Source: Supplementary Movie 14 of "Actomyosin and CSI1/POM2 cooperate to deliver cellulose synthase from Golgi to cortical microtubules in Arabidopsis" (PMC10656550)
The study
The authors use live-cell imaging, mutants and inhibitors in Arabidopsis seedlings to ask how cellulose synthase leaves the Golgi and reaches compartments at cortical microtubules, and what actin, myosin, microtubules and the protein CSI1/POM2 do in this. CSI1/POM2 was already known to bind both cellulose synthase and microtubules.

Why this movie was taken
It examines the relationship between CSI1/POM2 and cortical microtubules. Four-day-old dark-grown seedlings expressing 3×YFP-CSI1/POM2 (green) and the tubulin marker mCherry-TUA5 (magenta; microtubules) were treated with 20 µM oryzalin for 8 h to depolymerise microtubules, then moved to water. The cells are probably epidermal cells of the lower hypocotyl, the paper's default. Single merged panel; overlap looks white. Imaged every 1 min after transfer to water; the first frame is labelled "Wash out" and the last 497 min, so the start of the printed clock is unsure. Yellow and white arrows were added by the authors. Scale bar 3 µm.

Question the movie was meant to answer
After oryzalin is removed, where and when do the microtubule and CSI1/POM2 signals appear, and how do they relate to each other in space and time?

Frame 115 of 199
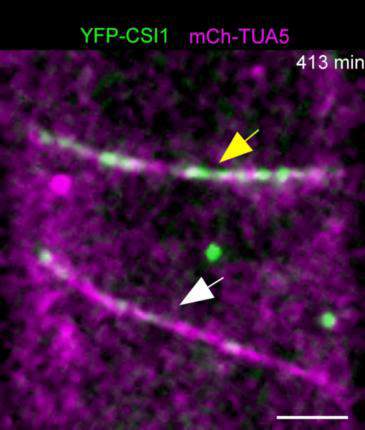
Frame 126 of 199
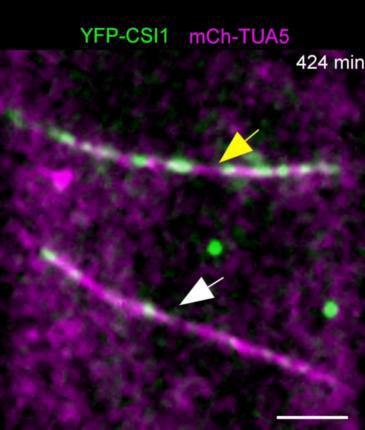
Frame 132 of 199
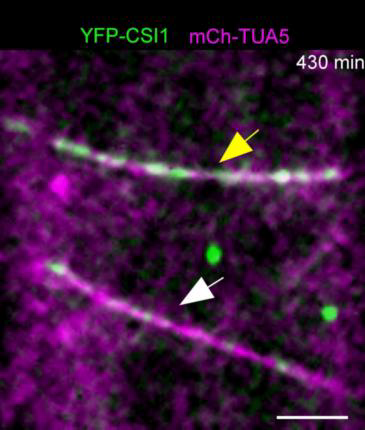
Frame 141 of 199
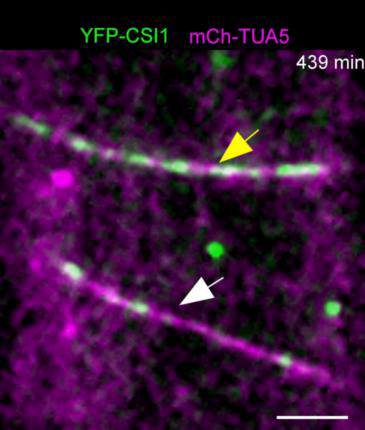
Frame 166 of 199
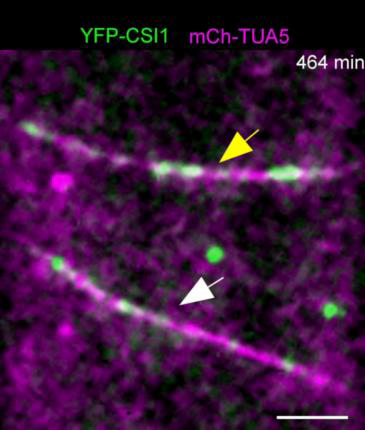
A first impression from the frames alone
One CSI1 patch moves back and forth on an unchanging microtubule, close to an oscillation. By eye on the sheets, the spot moves inward by about 1 µm until ~439 min, returns to the flank by ~451-457 min, moves inward again until ~485 min, then retreats slightly. That is about two excursions, roughly 45 min apart. The fixed mCherry body stays within about 0.1 µm over the same frames, so stage drift cannot explain it, and the microtubule's far end does not follow. Cellulose synthase can travel both ways on one track, but a complex pushed by its own polymerising glucan is expected to keep its direction, so repeated reversal of one patch does not fit simple co-transport. The patch could be a mixed population whose dominant direction alternates, a weakly held condensate pulled by competing forces, or a compartment tethered to actin or ER. Two cycles do not establish a true period.

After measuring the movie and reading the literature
A CSI1 patch zig-zags; true reversal unproven
After a microtubule-destroying drug was washed out, the position of one bright patch of the linker protein CSI1 zig-zagged by about 1.3 micrometres, with three turns, along a microtubule that stayed put, but simulated one-way particles passing and merging give similar zig-zags, so it is not shown that any particle turned back.

The test this claim most needs, separating one reversing patch from two streams of one-way particles, came out inconclusive, leaning against reversal. Nine distinct turns were tracked on the two filaments, and 0 of 9 were clean V shapes. Simulated one-way tracks produced paths with three or more turns about once per run. A blind scan found 4 and 7 V shapes, no more than one-way simulations (8.1 ± 3.6), though that scan also missed the flank turns. Tests for cause (labelled CESA, isoxaben, latrunculin B) cannot be run here.

What is seen is one bright CSI1 patch on one filament whose position goes from about 1.2 to 2.4 µm by frame 140, back to 1.4 by frame 161, out to 2.6 by frame 187 and back to 2.2. Two trackers agree. The filament does not slide: three other CSI1 spots on it stay within 0.1 µm SD, and the mCherry bodies shift by about 0.1 µm along its axis after smoothing.

Whether the same material turns is less clear. At the first turn the patch meets a fainter resident at 2.5 µm, merges and leaves it behind. Arms beyond this point are at background, so a free crossing is unlikely, but one mover could stop at the resident and another start from it. At the second turn the patch dims from frame 153 to 157 and a faint spot then carries on outward, so at least part of the signal is exchanged. The third turn is poorly isolated. Two excursions give no evidence of a period: 55% of power in one bin against a random-walk median of 58%.

The plainest reading is ordinary two-way traffic with stops, merging and splitting. Two-way movement of cellulose synthase complexes is established. Speeds here, medians of 79 and 99 nm/min, are below published values of about 300-400 nm/min, which could reflect prolonged oryzalin, submersion or impaired complexes. True reversal of a multi-complex patch remains possible at about 30%.

The paper uses the movie only to order microtubule assembly before CSI1 recruitment. Supplementary Fig. 6b appears to plot this filament and shows mid-filament zig-zags, without comment. The nearest known result I opened, PMC3952479, reviews two-way movement; what remains new is one slow zig-zagging CSI1 patch in one cell region. The other four movies opened are too short to test it.

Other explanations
1. The patch really reverses as a unit, for example CSI1 coupling opposed complexes in a slow tug of war. About 30%. For: runs of 11-15 min, V-like turn 1, no loss of summed light at the merge (3862 to 4551), more multi-turn paths in reversing than one-way simulations. Against: 0 of 9 turns clean, brightness dip at frame 155, identity lost at the resident.
2. A small CESA compartment tethered to the microtubule and moved by actin, ER or streaming. About 15%. For: such compartments change direction (PMC9477734). Against: those changes are rapid; here movement is slow and on the filament line.
3. Diffusion of a microtubule-binding protein. About 5%. Against: the CC1 fragment diffuses at 0.076 µm²/s in vitro (PMC6382854), much faster, without steady runs.
4. Filament sliding, stage drift, focus or display artefact. About 5%. Against: still bodies and still spots. Focus may add to the frame-155 dip.

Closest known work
Nearest opened: PMC3952479 (review): complexes move both ways along microtubules at 300-350 nm/min, slower in csi1 mutants or prolonged 20 µM oryzalin. Same: two-way traffic, slowing by drug. Left as new: only a slow zig-zag of one CSI1 patch, whose identity is unproven.
PMC10656550 (source, opened): same data, kymograph plotted, no turning described.
PMC6161165 (opened): 346-408 nm/min, and 397 nm/min in 20 µM oryzalin; no CSI1 and no reversal in the passages read.
PMC9477734 (opened): SmaCCs with rapid direction changes after mechanical perturbation; different label and speed.
PMC6382854 (opened): two-way diffusion of a CC1 fragment in vitro.
PMC5678151 (opened): 164 nm/min in Brachypodium (abstract); no reversal found.
Not opened: Chen 2010, Bringmann 2012, Li 2012, the main CESA/CSI1 motility papers. Ten searches gave no open paper on a reversing CSI1 patch, which is weak evidence of absence.

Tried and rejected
Rejected: stage drift and filament sliding as the cause; repeated or spliced frames (frame differences even apart from start-up and passing green bodies); saturation; a true period.
My own earlier reading was also rejected: I first took the V-shaped arms of a check as excluding crossing tracks. Simulated one-way traffic and the stricter test do not support that. Limits: simulated track numbers, lifetimes and brightness were chosen, not fitted; the blind scan missed the flank turns; the clean-V test finds reversals in only 8-14 of 25 reversing simulations (against 3-7 of 25 one-way), so failing it is not strong evidence against reversal either.

